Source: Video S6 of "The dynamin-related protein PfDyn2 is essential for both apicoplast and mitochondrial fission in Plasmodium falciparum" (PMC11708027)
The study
The authors use an aptamer system to switch off PfDyn2, a dynamin-related protein (a family of large GTPases that act on membranes), in blood-stage malaria parasites. The protein is made with anhydrotetracycline (aTc) and depleted without it. They follow organelles and daughter-cell (merozoite) formation in schizonts inside red blood cells.

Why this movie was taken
It is the PfDyn2-deficient (-aTc) film; a separate movie shows the +aTc control. Live parasites carry PfCINCH-mNeonGreen (green), marking the basal complex, a ring at the posterior end of each forming merozoite thought to give contractile force for division. MitoTracker Deep Red (10 nM, magenta) labels mitochondria. Panels: merge, green alone, magenta alone. It is a 3D rendering of Airyscan stacks, taken every 20 min over up to 13 h at 37°C; the video has far more frames than time points. The printed clock and scale label are too small to read here; the scale bar differs in length between the first and last frames, so magnification may change.

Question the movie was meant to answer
How do the basal complex rings and the mitochondrion behave over time in live parasites lacking PfDyn2?

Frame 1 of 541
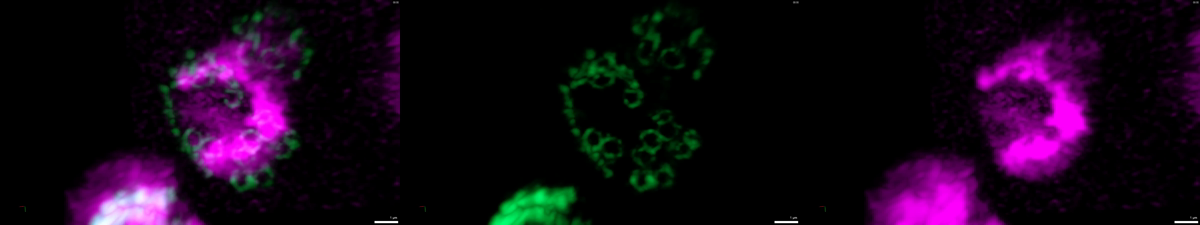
This is a malaria schizont inside a red blood cell, a parasite that copies its nuclei many times in shared cytoplasm and then divides into many merozoites at once. In normal segmentation, each daughter grows from its apical end beneath the parasite surface. A basal complex at the leading edge of its inner membrane scaffold first widens, then moves rearward and narrows to close the daughter's posterior end. The single mitochondrion branches and is split late, so that each merozoite inherits a piece. Dynamins commonly cut membrane necks, so depleting PfDyn2 tests whether mitochondrial division, ring closure or both depend on it.

The central schizont has already begun segmentation: PfCINCH marks many separate rings around its periphery, with open centres where they face us and short bars where they are probably seen edge-on. None of the clearly resolved rings has closed to a point, so these daughters are probably still open to the shared cytoplasm. MitoTracker forms a thick, connected crescent beside and beneath the rings, not one parcel per daughter. An undivided mitochondrion is expected at this stage even with PfDyn2, so this is not yet a defect. The dimmer ring cluster alongside may be part of this schizont or a neighbour.

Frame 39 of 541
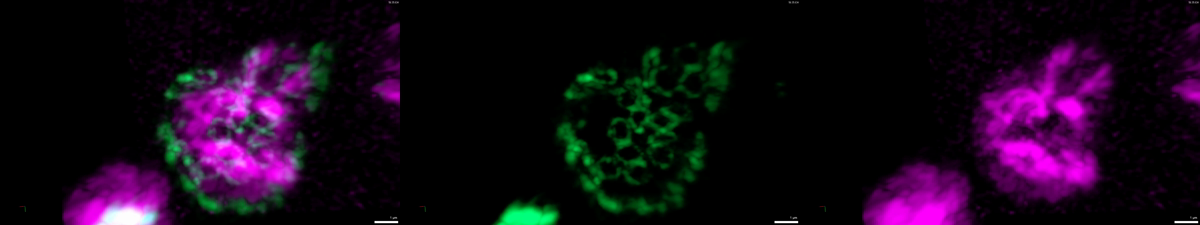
Over roughly an hour, if the time points are evenly spread, the schizont keeps building its daughters while its mitochondrion reorganises from a thick crescent into a more branched mass. The PfCINCH rings stay open. Those facing us now form a honeycomb across the parasite's centre and look slightly wider, consistent with the expansion phase in which each basal complex leads its daughter's membrane scaffold rearward. The schizont has probably also turned, bringing other rings into view, so I would not count these as newly assembled.

MitoTracker shows lobes and curved arms appearing between the rings, and one arm extends into the adjoining ring cluster. This favours that cluster belonging to the same schizont, though overlap in the projection remains possible. Normal mitochondria also branch toward forming daughters before division, so branching apparently starts with PfDyn2 depleted. Gaps between bright lobes are bridged by dimmer signal and are not evidence of fission.

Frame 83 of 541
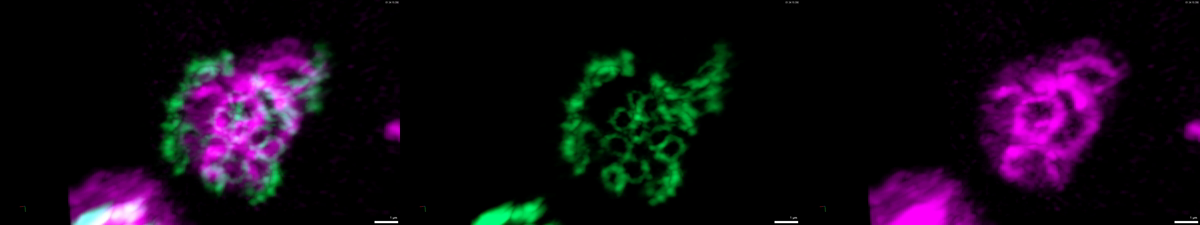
The schizont remodels its mitochondrion faster than its basal complexes. The picture changes in two steps here, probably two time points or about 40 minutes.

In the first step, MitoTracker changes from thick bands to thinner curved tubules, including a hook-shaped loop. In the second, the tubules form a nearly closed loop at the parasite's centre, with a wider arc around it and an arm still reaching the adjoining rings. This is probably one branched network spreading among the daughters, and no piece clearly separates. Some of the difference may come from the schizont turning, since the PfCINCH rings along one margin are also rearranged.

The basal complexes facing us remain open and similar in width, with no clear contraction. Mitochondrial branches lie beside or beneath several of them, but the projection cannot show whether any passes through a ring. Branching thus continues with PfDyn2 depleted; division remains untested.

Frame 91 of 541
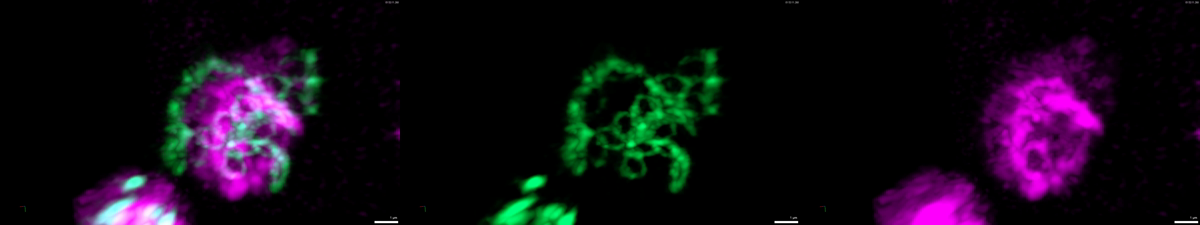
The schizont is still in the open-ring phase of segmentation, and its mitochondrion is still one large, mostly connected mass. Everything changes in a single step, probably one 20-minute time point. MitoTracker goes from a compact central loop to a broad arc around a dimmer middle, with a thick limb on one side and a small loop near the opposite end. The PfCINCH rings are rearranged in the same step: several in the adjoining cluster now face us, while others crowd at the centre. Because both structures shift together, much of this is probably the whole schizont turning, with tubule remodelling on top.

The mitochondrial arm into the adjoining cluster has faded to diffuse signal. That weakens my earlier argument that a shared mitochondrion puts those rings in this schizont, although the arm may have retracted or tilted out of view. The fading is not evidence of fission, since no separated piece appears. The resolvable basal complexes remain open, so neither closure nor mitochondrial division has yet been put to the test without PfDyn2.

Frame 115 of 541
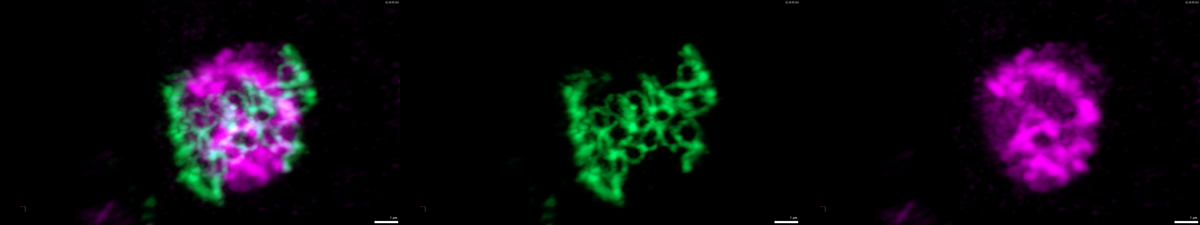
The schizont still holds its daughters open to the shared cytoplasm, while its mitochondrion keeps rearranging without visibly dividing. Two abrupt changes suggest two time points, about 40 minutes. MitoTracker first concentrates in masses at opposite ends of the parasite, with a small loop between them and a limb running along one side. It then returns to a broad, looped network around dimmer spaces. Because the masses do not stay apart, the first pattern was probably one network seen from another angle, not fission; the PfCINCH array is rearranged in both steps, again suggesting that the schizont turned.

The basal complexes now form a nearly continuous honeycomb across the parasite, reaching into the formerly adjoining cluster. This restores the case that those rings belong to this schizont, which my last note had weakened. The rings facing us remain open, about 1 µm across and similar in width, so PfDyn2-depleted daughters keep intact basal complexes, but contraction is not yet visible.

The neighbouring parasite, whose very bright PfCINCH had just resolved into separate elongated bars, is gone at the first step except for dim MitoTracker and PfCINCH remnants. It may have ruptured or moved out of the imaged volume; at the edge of the field the two cannot be told apart.

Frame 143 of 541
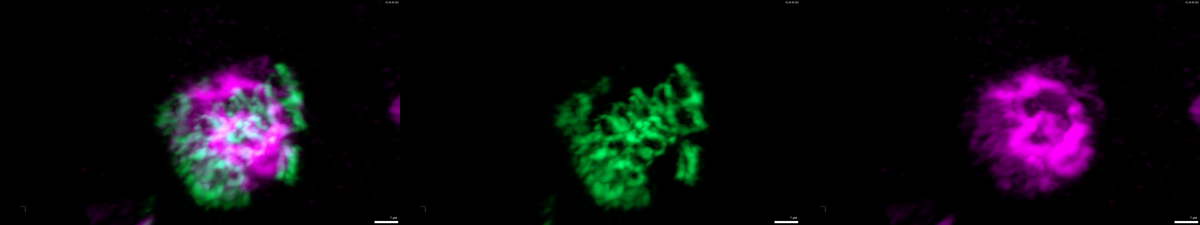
The schizont changes in a single step here, probably one 20-minute time point. Its mitochondrion consolidates into a thick, nearly continuous loop without visibly dividing. MitoTracker still outlines a large dark space and a smaller one beside it, as before, but the bright lobes between them now look joined by a thicker central limb. That argues against the earlier lobes being separate fragments and favours one network whose tubules shift or overlap differently. Fine streaks fringe its outer edge, but they could be blur rather than branches entering daughters, because PfCINCH is streaked too.

The basal complexes keep their overall arrangement, but many now look like slanted ovals or short bars instead of round rings, and a pair of parallel bars stands out at one margin. The schizont has probably tilted, or moved during the stack, so the apparent narrowing is not evidence of contraction. Rings that still show an opening have not closed to points, so these PfDyn2-depleted daughters probably remain open.

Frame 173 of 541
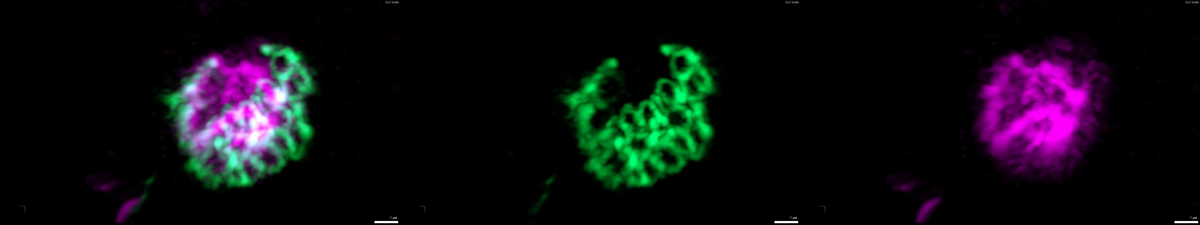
The schizont keeps its daughters in the open-ring phase while its mitochondrion spreads into a finer mesh. It changes in two steps, probably two time points or about 40 minutes. The PfCINCH slanted ovals and bars resolve into round, open rings in the first step and stay open in the second, which supports tilt or motion, not contraction, as the cause of their narrow look. Rings along the outer margin now look as wide as any seen so far, so the basal complexes are probably at or near full expansion, and losing PfDyn2 has not visibly stopped them from assembling or widening.

MitoTracker first gathers into two masses joined by dimmer strands, then becomes a mesh of thin tubules with a thick oblique limb. The reconnected pattern argues against fission between the masses. Mitochondrial signal fills a patch without rings and also underlies many rings, as expected if branches reach toward daughters, but whether any enters one remains unresolved.

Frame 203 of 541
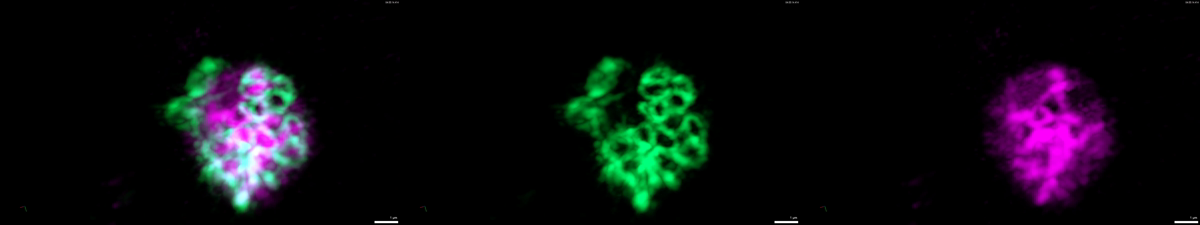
The schizont now arranges its mitochondrion as a thick central trunk with arms reaching toward the daughters, the layout known from other work to precede mitochondrial division. It gets there in two steps, probably about 40 minutes. MitoTracker first shows a mesh crossed by a bright band, with a bright knob below, then a trunk with side branches and a small loop. The knob does not persist as a separate piece, so I would not call it a fission product.

Several PfCINCH rings now face us as round, open circles. MitoTracker signal fills some openings, while at least two near the small loop are dark inside. This is the best hint so far that branches enter some daughters, but a tubule above or below a ring would look the same. The rings show no clear contraction, and the blurred ones on the opposite flank are probably tilted. Without PfDyn2, the parasite still branches its mitochondrion and holds wide basal complexes; neither division nor closure is visible yet.

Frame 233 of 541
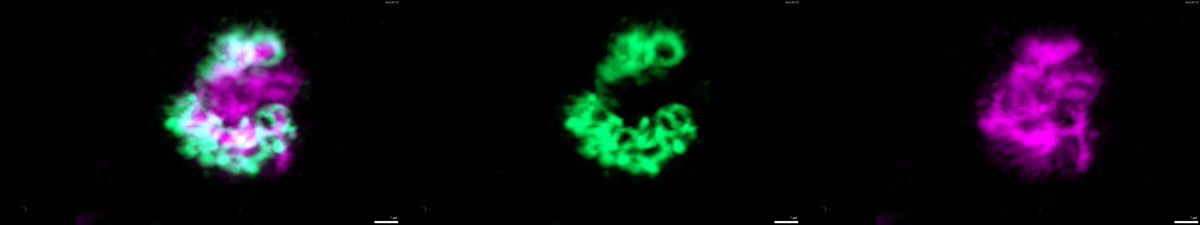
The schizont still has open basal complexes, but they now sit in a C around a ring-free region occupied by mitochondrion. It changes in two steps, probably about 40 minutes. The PfCINCH array first parts into an upper cluster and a lower group, which then settle into an arc. The schizont has probably turned, bringing a side with few daughters toward us; loss of rings is less likely, since the others crowd together along the arc.

Many lower rings now look smaller and some resemble bright dots. This could be the first contraction, but crowding and tilt would look similar, and a wide ring in the upper cluster and another beside the gap remain open.

MitoTracker's central trunk gives way to a broader mesh with side strands, and signal crosses the ring-free region between both clusters. The mitochondrion therefore probably remains one shared network. The upper ring overlies bright mitochondrial signal while the one beside the gap is partly dark, so the hint of uneven entry into daughters persists, still without proof of passage.

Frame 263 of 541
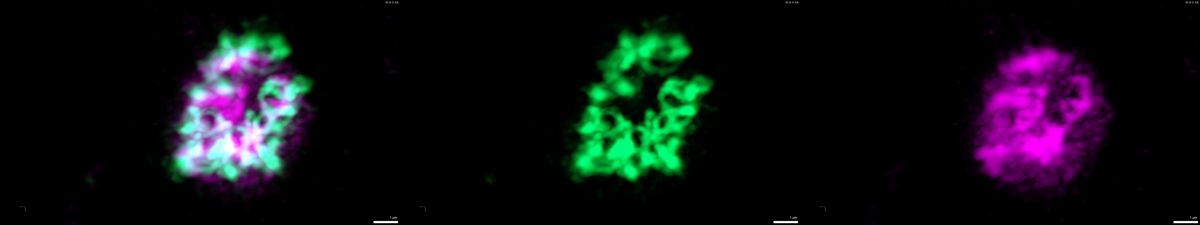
The schizont is still segmenting with open basal complexes, and its mitochondrion remains a shared mass. It changes in two steps, probably about 40 minutes. The PfCINCH array keeps its C shape in the first, then closes in around a smaller ring-free region in the second. A round, open ring reappears on the flank that had looked crowded and dotted, which weakens my last note's hint of contraction there. Two compact PfCINCH spots now lie between the upper and lower groups; they could be narrowed rings, but tilted ones are as likely.

MitoTracker first shows a bright forked tubule beside the gap, then a small loop around a dark centre, both among the same rings. The loop largely overlaps an open basal complex, so a tubule may skirt that daughter's opening instead of passing through it, although projection or signal crosstalk could create the match. The rest forms thick, joined lobes within a more diffuse haze, without clear fission. Neither daughter closure nor mitochondrial division is yet evident without PfDyn2.

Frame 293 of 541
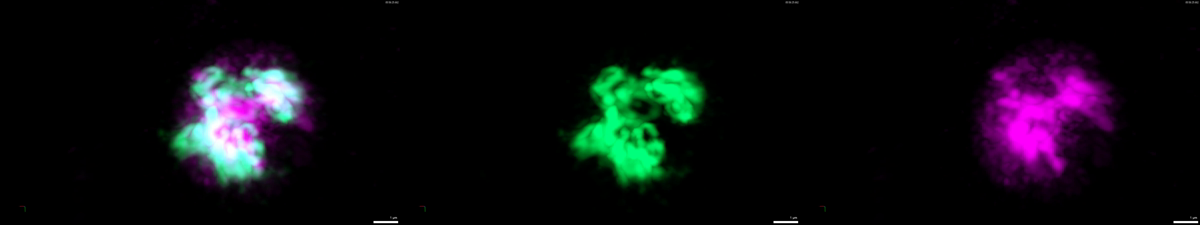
The schizont's basal complexes draw into tighter clusters around a still-shared mitochondrion, but the daughters remain open. This takes two steps, probably about 40 minutes. PfCINCH first parts into an upper and a lower cluster joined along one flank; the upper cluster then folds inward and its rings overlap. The parasite may be compacting as daughters are drawn together, but a turned view could also shorten the array.

One ring in the lower cluster stays clearly open in both steps, becoming more oval, and a dim outline around the central gap may be another wide basal complex seen deeper. The two compact spots from my last note do not establish a trend toward closure. Bright overlaps in the upper cluster are probably stacked or tilted rings.

MitoTracker forms a thick central mass with a limb into the upper cluster, still crossing the gap in the ring array. PfDyn2-depleted daughters therefore probably still share one mitochondrion. The round haze beyond the rings is probably diffuse or out-of-focus dye, not mitochondrial fragments.

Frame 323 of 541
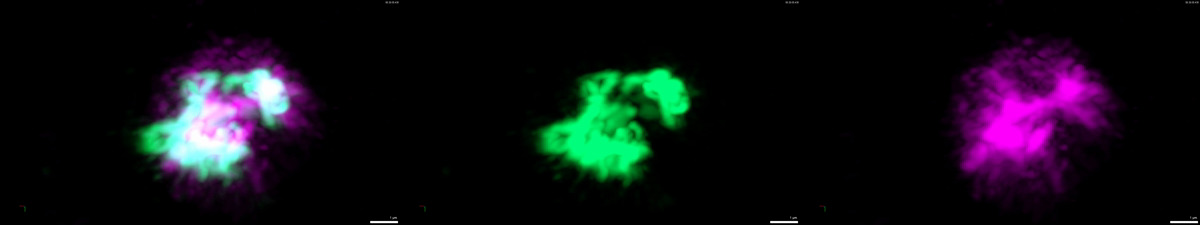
The schizont draws its basal complexes closer together and they brighten, while at least one daughter stays open and the mitochondrion stays shared, about 6.6 hours in. This is not clearly late: in other work basal complexes start forming about 40 to 42 hours after invasion, widen until about 46, and contract only in the last hours before egress (PMC11175456). The +aTc parasite also still has a spread PfCINCH array at a similar time in its own film, although the two did not necessarily start at the same stage.

The interval holds two steps. In the first, a PfCINCH ring in the upper cluster turns toward us with a clear opening. In the second, that opening becomes a narrow slant, while the lower rings merge into a nearly solid mass with streaked edges. The array's projected area falls from about 16 to 13 µm² and more of it saturates, which fits daughters' posterior ends crowding together and perhaps the start of contraction. Tilt, overlap and motion blur could do the same, and one small lower ring still shows a curved, partly open rim.

MitoTracker shifts from a central mass with side limbs to a thick oblique band spanning both clusters. The mitochondrion thus apparently remains connected across the daughter groups, without visible fission.

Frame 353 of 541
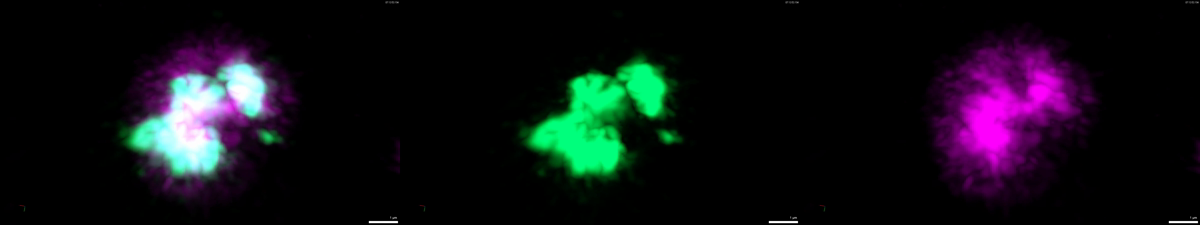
The schizont's basal complexes gather into separate clumps, while its mitochondrion still spans them as one mass and begins to radiate outward past them. This takes two steps, probably about 40 minutes. In the first, the small lower PfCINCH ring shows a clear opening, supporting tilt or blur, not closure, for its earlier partial rim. In the second, the array parts into a lower mass, a lobed middle group and a detached upper group. The lobes are probably several rings bunched edge-on; their openings are now mostly hidden, so contraction cannot be judged. An isolated PfCINCH spot appears at the margin and persists, nearer the clumps. It could be one daughter's ring set apart, or shed material, but its size alone does not show closure.

MitoTracker first extends thin tubules past the upper group toward the margin. It then keeps a dense body and upper limb, surrounded by dimmer streaks that point outward from the centre beyond the PfCINCH clumps on most sides. If the basal complexes mark daughters' inner, posterior ends, these streaks are probably mitochondrial branches lying in the daughters, still joined to a shared hub. Fainter streaks fringe PfCINCH too, so blur contributes, and no separated piece shows fission.

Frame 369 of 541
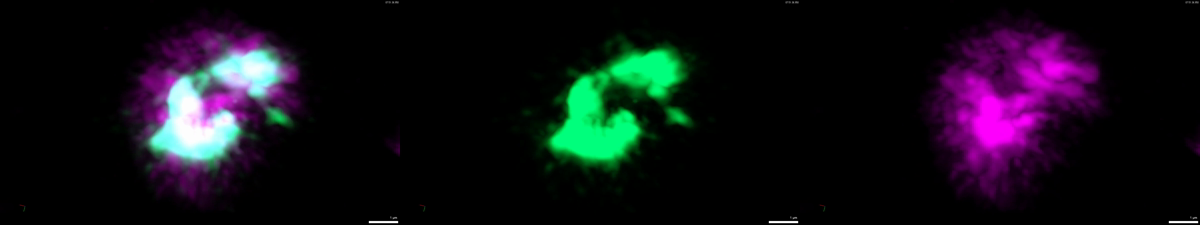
The schizont keeps its basal complexes in clumps that shift around one another, and at least one daughter still looks open. There are two steps, probably about 40 minutes. In the first, the middle PfCINCH group shows a small, round, dark opening, probably one ring turned toward us. This ring is roughly 0.7 µm across, against about 1.1 µm for the open rings earlier, which would fit partial contraction. Bright, overlapping signal can fill in a ring's centre, however, so one ring is weak evidence. In the second, the array curls into a hook around a ring-free space, and a faint loop bridges the middle and upper groups. The upper group I called detached was therefore probably separated only by viewing angle or loose packing. The isolated spot first lies against that group, then apart again, so it persists but its identity is unresolved.

MitoTracker sharpens into a dense body with a limb toward the upper group, then that limb becomes streaky and diffuse. Because the limb was present before and its neighbours stay bright, its fading is weak evidence for fission or lost membrane potential. No separate mitochondrial parcels for individual daughters are visible.

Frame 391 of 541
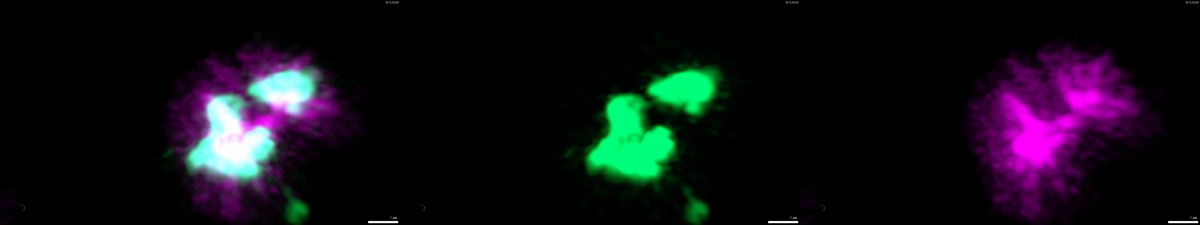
The schizont pulls most of its basal complexes into two compact clumps, yet its mitochondrion still bridges them. After near stasis this happens in one step, probably a single 20-minute time point. The PfCINCH hook folds into a lobed lower mass, the upper group becomes a smooth clump, and the faint loop between them now caps the lower mass. Turning could produce part of this, but the continued clumping suggests that daughters' posterior ends are crowding around a common centre. Faint ring-like outlines within the lower mass may be basal complexes, too overlapped to show whether they are open.

MitoTracker now forms a V: a dense body within the lower clump sends one arm along its flank and another across the PfCINCH-free gap to the upper clump. That limb has sharpened again, supporting a shared, undivided mitochondrion. An uncut mitochondrion could tether daughters without PfDyn2, but that is a guess.

The isolated PfCINCH spot is gone from beside the upper group, and a tailed spot lies beyond the lower clump. It may have moved or be different material, so I can no longer say it persists.

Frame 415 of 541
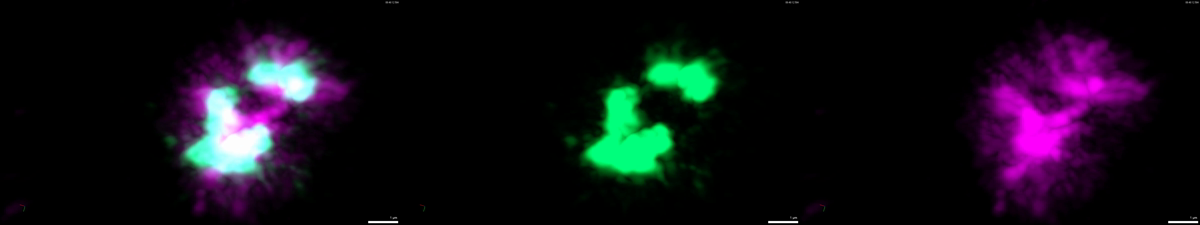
The schizont keeps its basal complexes in two main clumps bridged by mitochondrion, with no clear step toward separate daughters. There are two steps, probably about 40 minutes. In the first, the upper PfCINCH clump resolves into several adjoining lobes and the lower one opens into a bent mass with two arms; both arrangements largely hold in the second. The upper clump I called smooth was therefore probably several basal complexes overlapping, so its earlier compaction was at least partly viewing angle. Each lobe could be one ring or a few. No opening is clear, but saturated signal can fill a ring's centre, so closure remains unproven.

MitoTracker's bridging limb looks beaded in the first step, then more continuous in the second. Beading can precede fission, but here it leads to no visible break, consistent with a mitochondrion still uncut without PfDyn2.

The tailed PfCINCH spot first sits against the lower clump, then is no longer visible there. It may have merged, turned behind it or drifted off.

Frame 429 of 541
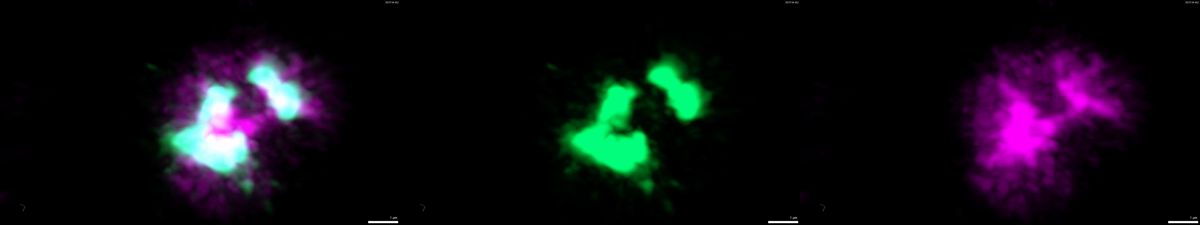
The schizont stays in the state it reached earlier, with basal complexes in two groups joined by undivided mitochondrion, after a single step that is probably one 20-minute time point. The upper PfCINCH clump swings into a slanted pair of lobes, probably because it turned. In the lower mass, the upright arm now joins the base through a dimmer waist beside a small dark notch. This suggests that at least two sets of basal complexes are packed there, not one fused structure. The notch could be part of a ring's opening, but no complete rim surrounds it, so closure remains unresolved.

MitoTracker loses its fine outer streaks, yet the dense lower body still connects through a narrower neck to a forked limb beside the upper group. The neck could be a constriction or a tilted tubule; no break is visible. Some nine to ten hours in by this step count, the PfDyn2-depleted daughters still appear to share this mitochondrion, consistent with failed or delayed fission.

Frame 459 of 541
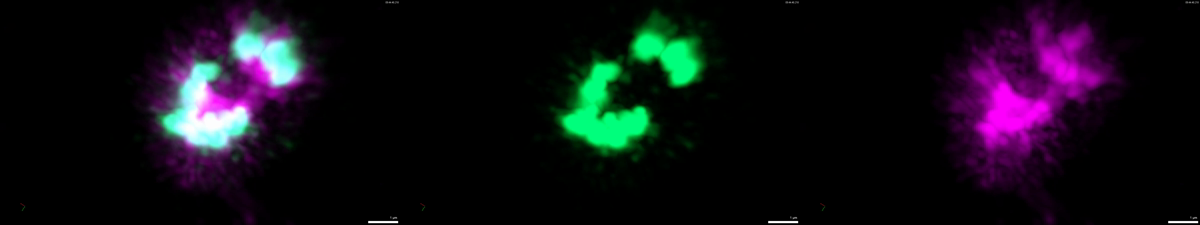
The schizont appears to hold its basal complexes in an arc around a mitochondrion it has not visibly cut. There are two steps, probably about 40 minutes. In the first, the PfCINCH arm above the lower mass rounds into a cap, nearly separated from the base by a thin cleft. In the second, cap and base form a C with a scalloped inner edge, and the upper group resolves into adjoining round lobes. This supports several packed basal complexes, not one fused structure. The small scallops could be individual narrowed rings, but overlap and saturation hide any openings, so contraction remains unproven.

MitoTracker first shows a rounded knob beside the dense body, which is no longer distinct after the second step, so it is weak evidence for fission. The dense body then lies largely in the C's hollow, with dimmer signal reaching the upper group. If the basal complexes mark daughters' posterior ends, mitochondrion is probably caught between them, as failed division without PfDyn2 could produce; the dim bridge makes continuity less certain.

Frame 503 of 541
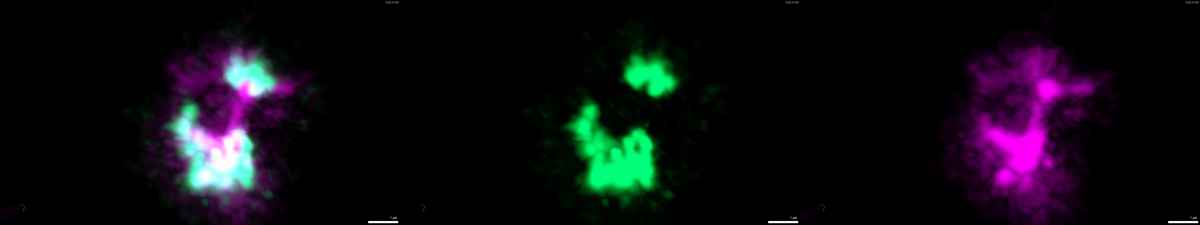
The schizont still holds one connected mitochondrion across both groups of daughters, about 10.4 hours in, and some basal complexes now become individually visible. There are two steps, probably about 40 minutes. In the first, MitoTracker's dim bridge sharpens into a continuous strand between the dense body and the upper group; in the second, it ends in a bright knob there with a side branch. This removes the doubt in my last note about continuity and favours failed or delayed fission without PfDyn2. A knob at the dense body's base stays attached.

In the second step, the smooth PfCINCH arm resolves into small beads, and the lower mass into finger-like lobes and a small ring with a dark centre. The beads are probably separate basal complexes, narrowed or seen edge-on. The ring looks smaller than the early ones, consistent with partial contraction without full closure, though its hole could be a gap between neighbouring complexes. The sudden detail probably reflects turning or less motion, not new assembly.

